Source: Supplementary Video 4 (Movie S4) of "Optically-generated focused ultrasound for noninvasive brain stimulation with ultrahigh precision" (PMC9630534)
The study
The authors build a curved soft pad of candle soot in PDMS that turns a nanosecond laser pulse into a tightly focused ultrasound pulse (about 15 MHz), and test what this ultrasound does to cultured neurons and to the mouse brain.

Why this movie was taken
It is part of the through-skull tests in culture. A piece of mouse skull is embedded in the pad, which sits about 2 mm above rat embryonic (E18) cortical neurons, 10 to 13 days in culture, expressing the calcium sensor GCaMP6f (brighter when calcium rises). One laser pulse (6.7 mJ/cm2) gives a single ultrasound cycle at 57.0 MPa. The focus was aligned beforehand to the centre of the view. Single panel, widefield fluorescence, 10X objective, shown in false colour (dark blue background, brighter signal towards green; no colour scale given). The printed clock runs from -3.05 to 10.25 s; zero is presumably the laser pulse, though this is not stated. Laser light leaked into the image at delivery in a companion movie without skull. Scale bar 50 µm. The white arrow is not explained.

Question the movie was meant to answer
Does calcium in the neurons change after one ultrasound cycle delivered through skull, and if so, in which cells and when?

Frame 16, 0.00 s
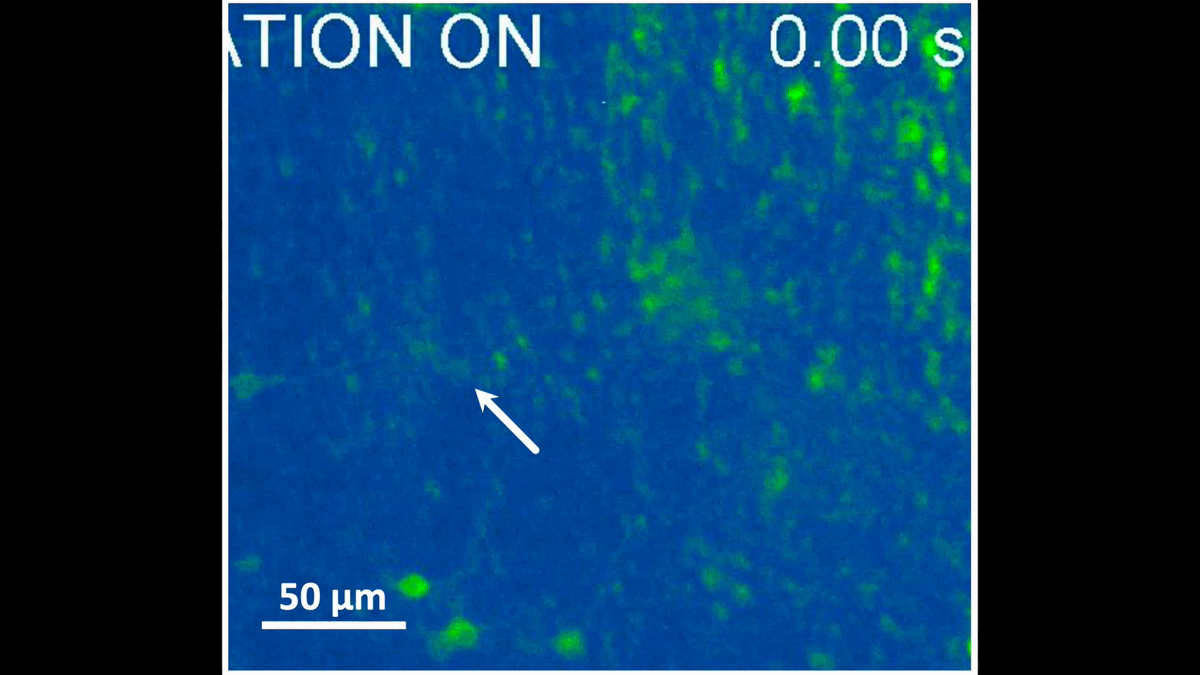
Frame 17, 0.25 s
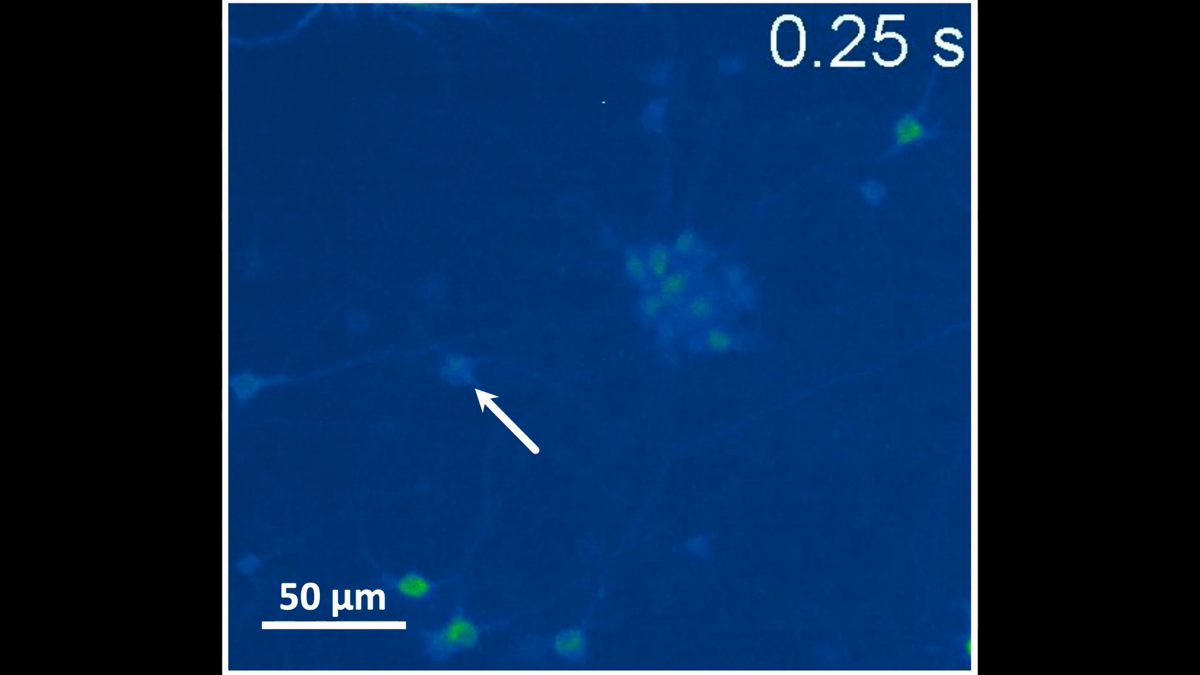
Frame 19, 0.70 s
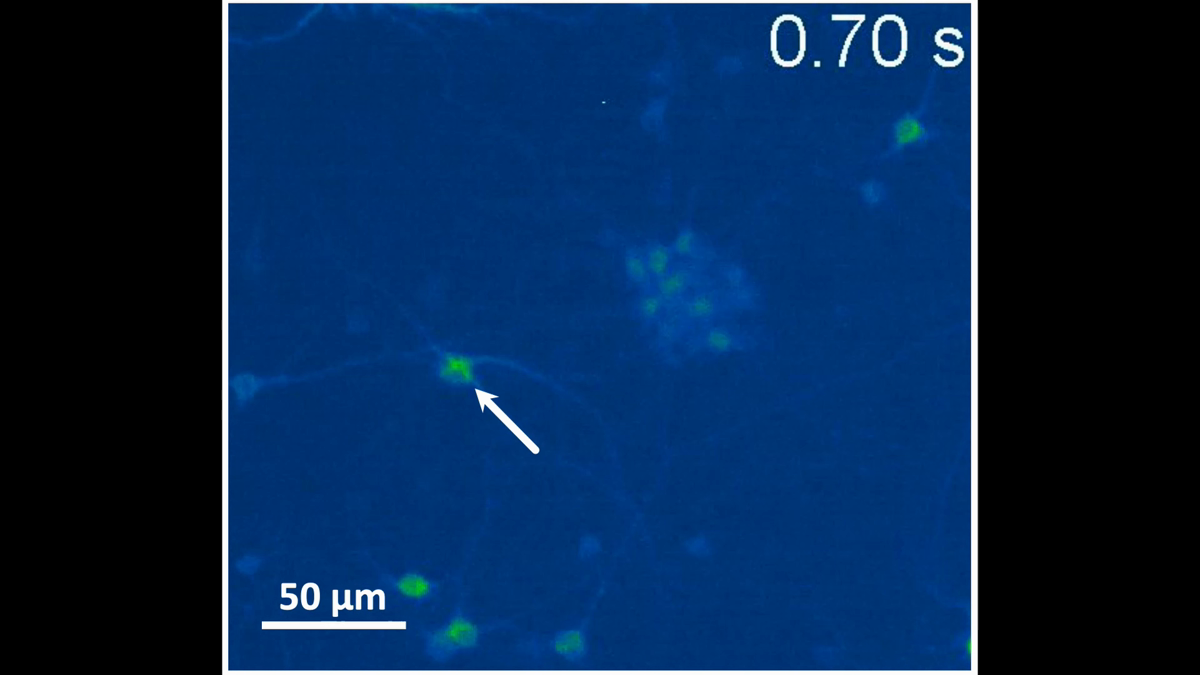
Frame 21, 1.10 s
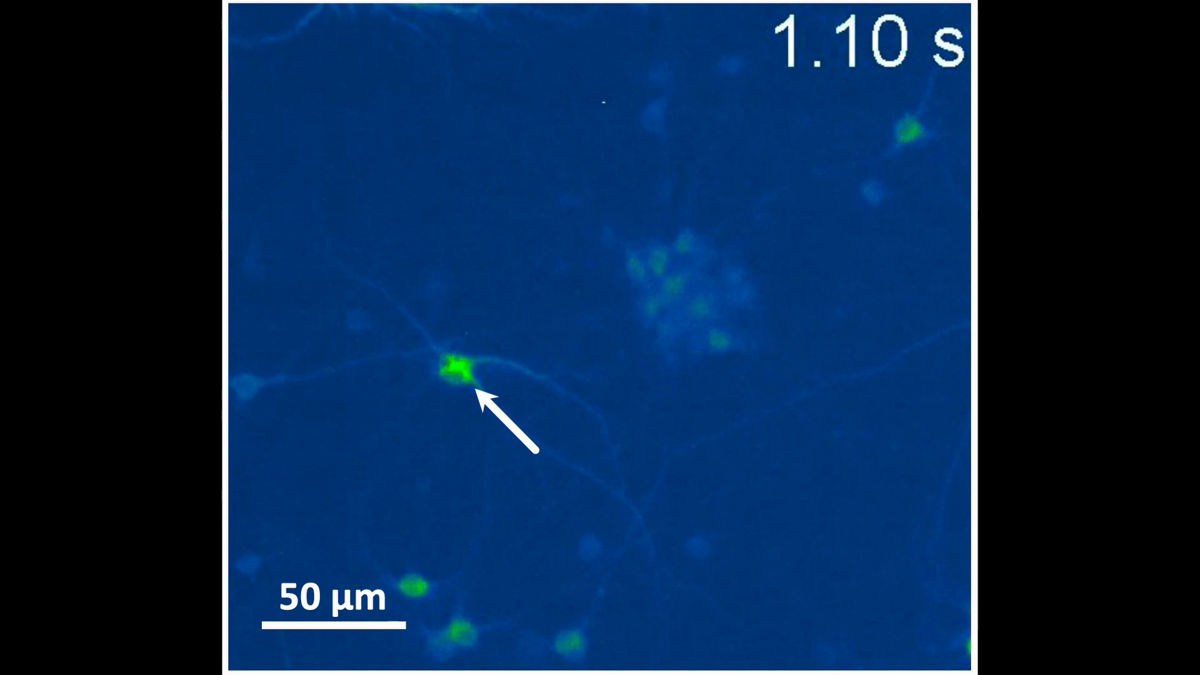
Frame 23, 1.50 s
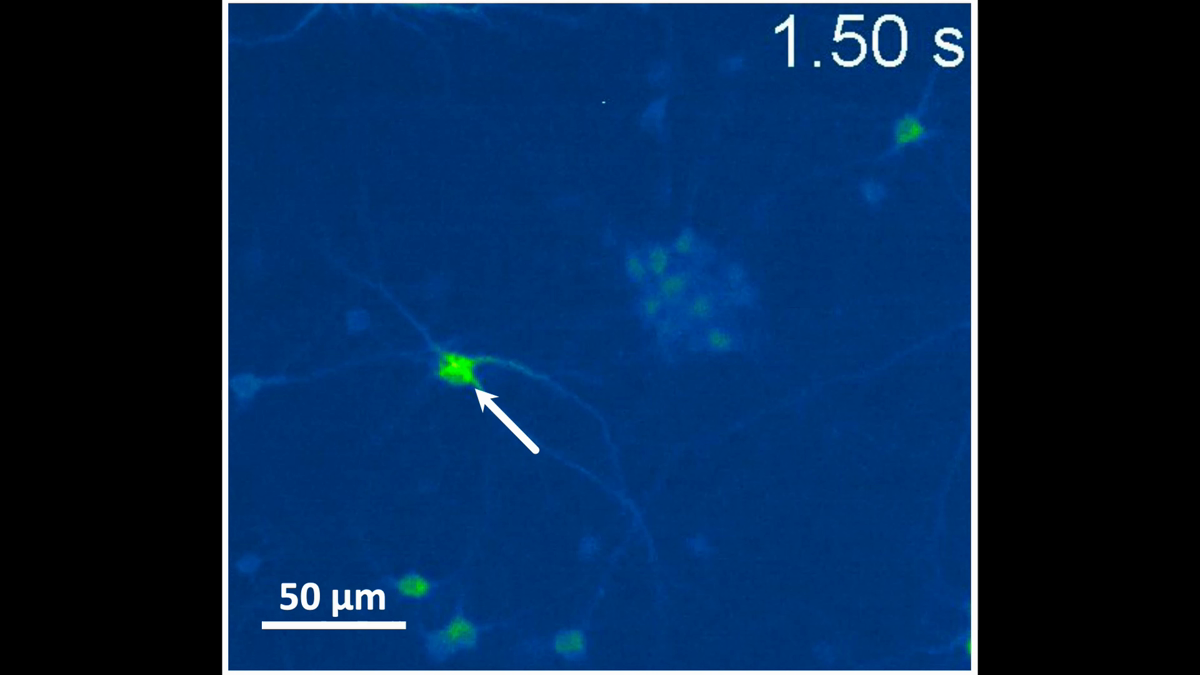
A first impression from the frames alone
Delayed, accelerating calcium load lasting nearly 2 s after a sub-microsecond stimulus. Seen: the soma is only slightly raised at 0.25 s, climbs steeply at 0.45-1.10 s and peaks at about 1.7-1.9 s, with several processes rising too. Known: GCaMP6f nears its peak within roughly 50-200 ms of a short burst, and the ultrasound cycle lasts well under a microsecond. So the mechanical event and one brief spike burst are both too short to explain the climb. Inference: the pulse probably started a process that sustained itself, such as a depolarising plateau with repeated spikes, a slow inward current switched on by initial calcium (for example TRPM4-type channels), store release, or a small tear that kept depolarising the cell until it resealed. The small first step followed by acceleration suits a trigger plus amplifier better than one large immediate influx, although sensor nonlinearity could exaggerate the acceleration.

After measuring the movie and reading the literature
One ultrasound click, calcium climbs over a second
In the one neuron that clearly responded to a single through-skull ultrasound cycle, calcium went on rising in the cell body and branches for about 1.7 seconds, slower than in three cells stimulated without skull, and the paper's own average trace already shows such a slow rise.

The tests that could name the cause (voltage, tetrodotoxin, channel or store block, a membrane-damage dye, raw traces) cannot be done on this movie, and two measurements went against the first reader. The acceleration did not hold up, and the slow climb belongs to one cell.

What is seen: after one cycle through skull, the arrowed neuron, silent for three seconds, is above baseline at 0.25 s, half-way up at about 0.8 s and maximal at 1.7-1.95 s. Its six measured neurite regions follow, with half-rises within 0.12 s of one another and of the soma, even about 115 um away. Eight smaller events in four other cells of the field rise in 0.19-0.48 s against 1.1-1.2 s here, so frame rate alone is not the cause.

What does not hold: the colour table bends within the soma's range. My correction turns the soma's rise into a slightly slowing one, but I could not validate it. In neurites below the bend, late slope exceeds early slope beyond noise in only two of six. A constant drive of 1.6 s fits about as well as a growing one. A small trigger followed by an amplifier is thus neither shown nor excluded.

Repeat: in the direct-stimulation movie three of three cells peak after 0.8-1.5 s but reach half height by about 0.3 s. Slowness of the degree seen here is one of four cells. Dose, skull, cell type or network input could differ between the dishes.

Explanation (inferred): a drive outlasting the pulse, most simply repeated firing on a whole-cell depolarisation. The near-synchronous rise speaks against a wave creeping from one site. A resealing leak, network input or a coincident spontaneous event remain open; small neighbours and distant processes were also active at 0.85-1.7 s.

In print: the source paper's mean transcranial trace peaks about 1.6 s after the laser, and its direct traces at about 1 s or later; the passages read say responses come right after the cycle and do not discuss rise time. Supplementary Fig. S8 could not be displayed. The nearest opened study, with 500 ms ultrasound, reported a maximum at about 1.7 s and traced it to mechanosensitive entry amplified by TRPM4 and T-type channels. What is left is narrow: in one neuron, a similar time to maximum followed a cycle of about 0.1 microsecond, so ongoing sound may not be needed.

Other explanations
1. Network burst, synaptic drive or chance spontaneous event (about 20%). For: culture is spontaneously active; small cells peak at 0.85 and 1.70 s, far processes at 1.25-1.5 s; n is one. Against: silent for 3 s before, above baseline in the first clean frame, slower than 8 of 8 other events.
2. Membrane leak that depolarises until it reseals (about 13%). For: very high pressure; soma still 24% raised at 10.25 s. Against: neurites return to baseline; half-rise synchronous over the arbor; the paper reports repeatable responses and no loss of viability after 30 cycles, though not for this cell.
3. Slow wave or store release from one site (about 5%). For: the group reported a 75 um/s wave with another device. Against: that speed predicts about 1.5 s over 115 um; measured half-rise differs from the soma by 0.03 s, interval -0.02 to 0.15 s. Cell-wide store release is not excluded.
4. Slow sensor or clipping makes a short load look long (about 7%). For: bright soma, sensor saturation possible. Against: dim neurites below the colour bend show it; other cells rise faster.
For the acceleration alone, display or sensor nonlinearity is about 75% likely to be enough.

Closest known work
NEAREST: PMC8789820 (opened). Same: cultured cortical neurons, GCaMP6f, 200 ms onset delay, maximum at about 1.7 s, said not to be sensor kinetics, gradual build-up amplified by TRPM4 and T-type channels. Differs: 300 kHz for 500 ms, mouse. Left as new: one rat neuron with a similar time to maximum after a single cycle of about 0.1 us; this is already in the source paper's Fig. 4c as a mean.
PMC8277806 (opened): same group, single sub-microsecond pulse activates a neuron; tetrodotoxin block shown for a 1 ms train; 75 um/s wave. Differs: fibre near field; trace figures not viewed.
PMC11348214 (opened): same group, 3 ms photoacoustic trains; blockers reduce and TRPC1/TRPP2/TRPM4 overexpression raises responses; first spike about 4 ms after onset, which argues against a slow trigger in that setting.
PMC11648612 (TRPC6; search result only).

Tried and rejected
Colour correction by soma core against halo: not validated. Impulse with 50 ms rise and free double exponential: worse fits. Leftover laser light at 0.25 s: rejected for the background, but far right processes stood at 0.64 and 0.35 of their later peak in that frame, unexplained; other axons may have responded at once, which would not fit the paper's 'only the neuron in the middle'. Automatic search for all rising objects: too noisy (it flags the cluster and scale-bar text before the pulse), discarded. One spontaneous event badly windowed, dropped. Literature on shock or bubble stimulation of neurons: nothing relevant. Fig. S8 could not be displayed.

